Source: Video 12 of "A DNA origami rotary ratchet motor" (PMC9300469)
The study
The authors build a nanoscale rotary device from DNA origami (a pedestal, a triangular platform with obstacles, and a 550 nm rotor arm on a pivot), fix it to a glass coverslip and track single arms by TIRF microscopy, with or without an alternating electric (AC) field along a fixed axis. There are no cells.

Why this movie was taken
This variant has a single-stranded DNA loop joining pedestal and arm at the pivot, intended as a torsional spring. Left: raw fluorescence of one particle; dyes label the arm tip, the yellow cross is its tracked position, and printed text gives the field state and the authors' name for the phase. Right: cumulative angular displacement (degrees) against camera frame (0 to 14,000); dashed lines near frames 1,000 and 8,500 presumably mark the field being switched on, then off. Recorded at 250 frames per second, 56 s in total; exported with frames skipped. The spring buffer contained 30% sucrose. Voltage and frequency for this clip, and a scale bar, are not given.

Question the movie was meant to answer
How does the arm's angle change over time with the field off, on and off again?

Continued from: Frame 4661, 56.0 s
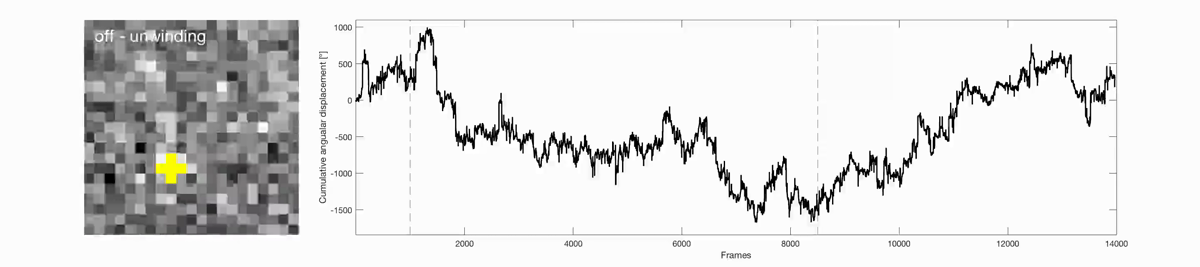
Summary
The device is a 550 nm DNA arm pivoting on a fixed pedestal among obstacles, with a single-stranded loop joining arm and pedestal. Thermal kicks move it; an AC field adds force along one axis, and the obstacle landscape probably turns that into a directional bias. Winding should cost the loop entropy and build opposing torque.

Before the field (0–4 s) the arm wandered between about 0° and +700°. Once powered, it first rose to nearly +1,000°, then turned negative by 7–8 s, lingered mostly between −350° and −950° until about 22 s, and backtracked twice by 25.7 s. It then reached about −1,650° just before 29.7 s, recoiled, and rewound to similar depths near 32 and 34 s.

After switch-off at 34 s it unwound, stalled near −950° until about 40 s, then passed zero at 44.4 s. It stayed mainly between 0° and +750°, apart from a dip to −350° near 54 s that may be a miscounted turn.

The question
With the field off, the angle fluctuates without sustained direction. With it on, the arm winds unevenly by about five net turns. With it off again, the arm regains about five turns in roughly 11 s, then fluctuates around its old range. The 24.5 s frame shows the plateau, 39.3 s the deep winding and early unwinding, and 46.3 and 56.0 s the return.

The movie answers how the angle changes clearly in outline, but the exact turn count is uncertain. Several steps of about one turn occur within 0.1 s while the tip hardly moves, and the plotted angle and tip position drift out of register over several seconds. It answers why only partly. Unbiased diffusion at the unpowered arm's typical 200–250° per second would spread it by about two turns in 11 s, so a five-turn return by chance would be unusual but not impossible in one trace.

The paper's other movies help. In Video 13 a second loop-bearing arm winds to about −1,900° and returns past zero within about 5 s of switch-off, then winds again to about −1,600° and regains over three turns by the end. Loop-free arms (Videos 1 and 2) instead run on for about 70 turns under the field. Together these favour a loop that limits winding and drives the return, although field strength and buffer may differ between movies.

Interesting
First, the loop may cap winding at about five turns. This arm turned back near −1,600° to −1,650° three times, and the Video 13 arm turned back near −1,900° and −1,600°, whereas loop-free arms show no such limit. Confidence is moderate for a cap, low for its origin. Longer driving at several voltages should shift a torque-balance limit, whereas a fully stretched loop would give a nearly fixed one.

Second, the resting range spans two to three turns, which suggests a very soft spring with slack near its centre. The mean angle was about +320° before the field and +240° over the last 11 s, so the centre returned to within a quarter turn. If that late spread (about 200°) were an equilibrium one, the stiffness would be near 0.1 thermal-energy units per radian squared. Confidence is moderate for the breadth, low for the stiffness. Long field-off recordings with and without the loop would give proper angle distributions.

Third, unwinding came in pauses and bursts, and recoils of up to two turns occurred even under power. Obstacles could cause the pauses, but they repeat every turn and cannot choose a turn count; the winding pause (around −600°) and the unwinding pause (around −950°) also sit about a turn apart, so they give little sign of one preferred wound state. Confidence is low. Repeated wind–release cycles on many brighter particles would test it.

